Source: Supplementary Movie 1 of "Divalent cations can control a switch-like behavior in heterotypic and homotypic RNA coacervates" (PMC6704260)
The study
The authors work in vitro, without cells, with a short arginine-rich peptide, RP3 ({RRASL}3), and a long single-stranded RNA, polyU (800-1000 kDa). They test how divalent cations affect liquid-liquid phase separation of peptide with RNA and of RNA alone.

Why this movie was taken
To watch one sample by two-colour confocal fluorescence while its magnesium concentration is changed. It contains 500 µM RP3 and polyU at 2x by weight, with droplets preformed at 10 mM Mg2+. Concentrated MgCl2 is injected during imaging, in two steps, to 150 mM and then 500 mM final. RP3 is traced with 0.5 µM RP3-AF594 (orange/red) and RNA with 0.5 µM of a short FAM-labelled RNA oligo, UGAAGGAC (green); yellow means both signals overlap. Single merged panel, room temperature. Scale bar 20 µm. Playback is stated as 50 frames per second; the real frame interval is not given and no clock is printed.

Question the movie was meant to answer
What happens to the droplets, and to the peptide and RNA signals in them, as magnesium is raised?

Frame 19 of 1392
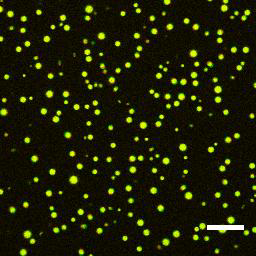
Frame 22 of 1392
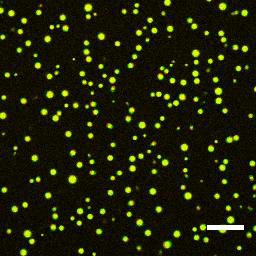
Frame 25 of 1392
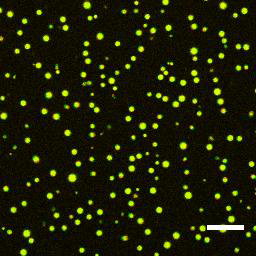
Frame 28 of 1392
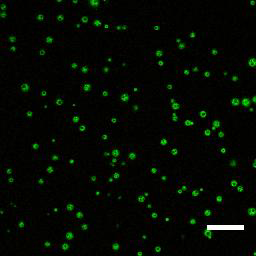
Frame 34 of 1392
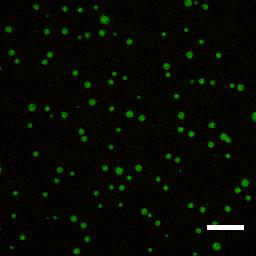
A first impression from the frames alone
Transient vacuoles after the Mg2+ jump, one in small droplets and several in large ones. Seen: at frame 28 peptide-depleted bodies have dark holes inside an RNA-tracer rim, with a single central hole in many small droplets and several pockets in large ones. No baseline frame shows this. By frame 34 the holes are faint, but close-up frame 40 again shows dark centres or notches in some droplets, so filling may be slower or less complete than my notes stated. Established: vacuoles are known in arginine-rich peptide-RNA droplets driven abruptly across their phase boundary. Inference: a size-dependent hole number suggests an intrinsic spacing set by how fast the peptide leaves relative to internal diffusion, here triggered by a divalent salt jump instead of added RNA.

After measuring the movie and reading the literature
Brief holes in RNA droplets after magnesium injection
In the first stored frame after magnesium is injected, 20 of 79 measured peptide-RNA droplets show a small dark hole in the RNA tracer, and few do in later frames; the movie is too coarse to show whether bigger droplets hold more holes.

No test available here can show that the holes are true vacuoles: that needs DIC, labelled polyU, raw channels or a repeat, and only one injection event exists. What can be shown is a change in the tracer image.

When concentrated MgCl2 reaches these peptide-RNA droplets, the peptide signal is lost first and RNA-tracer bodies outlive it. In the first stored frame afterwards (28), 20 of 79 droplets have an enclosed dark hole, against 0 of 1309 before injection, 6 of 335 in frames 34-46 and 1 of 1317 solid discs given matching compression and 10% noise. Unsaturated baseline peptide signal shows no holes.

Time course: 5 of 77 at frame 31 and 3 of 61 at frame 40. At shallower thresholds the decline is weaker (11/79, 7/77, 5/61 at 20% depth), so a few residual holes at frame 40 are possible. The claim of one hole in small and several in large droplets is not confirmed: at most 1 of 79 has two holes, and number does not correlate significantly with diameter. But droplets span 4-9 pixels, and synthetic double holes are often misread, so it is not excluded.

Evidence against vacuoles: centre/ring ratios equal controls, texture has no blob-like autocorrelation, and 30% pixel noise would mimic the dips.

The event is not a clean jump to 150 mM. Between frames 25 and 28 the field is replaced and the background drops about fivefold in both colours, then recovers over about 30 frames; the second injection gives the same drop. Methods say 2 uL of concentrated MgCl2 was injected. I infer, without a concentration measurement, that droplets briefly sat in nearly unmixed salt above the 300 mM where polyU condenses. That would explain tracer bodies with the colour ratio of final homotypic droplets (0.19 vs 0.20) that later dissolve.

Best account: polymer-poor pockets formed because composition changed faster than droplets could equilibrate (about 50%). Uneven tracer redistribution (25%), injection imaging effects (15%) and noise (10%) remain.

The source paper shows only solid end states in Fig 2c and no holes in the text, figures and supplement pages opened. The mechanism, including more pockets in larger condensates, is published in PMC9908939. What remains new is at most the divalent-salt trigger, in one event.

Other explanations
1. Tracer rather than density heterogeneity (about 25%): the 8-nt FAM oligo redistributes unevenly while polyU stays uniform. For: only the tracer is seen; its partitioning varies strongly with Mg2+ (Table S1). Against: nothing measured here excludes it; needs DIC or labelled polyU. 
2. Imaging effects of the injection (flow during scanning, defocus, refractive-index mismatch; about 15%). For: field replaced, 7 px shift between frames 28 and 31; Movie 2 frames 99 and 107 show scan tearing. Against: enclosed holes within round outlines, although round compact droplets were the ones selected. 
3. Compression plus pixel noise (about 10% at frame 28). For: 30% noise would mimic it; texture is pixel-scale. Against: 10% noise at JPEG quality 75-78 reproduces the dips of frames 34-46 but not 28, and frame-28 droplets are brighter than those of frames 31-46, so relative shot noise should be lower. It does not fully explain the few late enclosed holes (6/335 vs 1/1317 surrogates). 
4. Vacuoles present before but hidden by green saturation: unlikely; unsaturated red shows none at baseline. 
5. Size-set hole number: not testable at this pixel size.

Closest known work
Nearest paper opened: PMC9908939. Polymer-poor droplets nucleate inside condensates after fast composition changes because diffusion is too slow; more in larger condensates and with faster changes; poly-rA/PEG on cooling, reconstituted stress granules on RNA addition, and a general model. Same: mechanism and the proposed size dependence. Differs, and what is left as new: the trigger (divalent-salt injection), simultaneous peptide loss, far smaller droplets (2-5 um across vs 14-38 um radius). It also cites vacuoles in peptide-RNA condensates. 
PMC10275875 (passages opened): enzyme-driven vacuoles in DNA-nanostar droplets; says vacuoles are known elsewhere, typically from re-equilibration. Differs: enzymatic, slow. 
PMC4756681 (abstract only): electric-field vacuolization of polylysine-DNA coacervates. 
PMC8894376 (abstract only): RNA addition gives hollow multiphasic condensates. 
The group's earlier RP3-polyU paper (source reference 12) is the nearest system; the one PMC id tried is not in the open collection, so its details are from memory and brief mentions.

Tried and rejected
Central-dip ratio: no difference from controls; blur hides holes in 5-6 px droplets. H-minima counts: few positives, 10/79 at frame 28. Persistence of dips between frames (rho 0.32-0.59): not used, dip depth also tracks size in solid discs. JPEG-grid alignment: flat. Texture autocorrelation: about zero in frame 28 and controls, so no separation of pockets from noise. Movie 2 as control: different perturbation. Corrected on re-check: my first statement that frame 40 shows nothing beyond background was too strong; shallow holes there are 5-6 of 61.

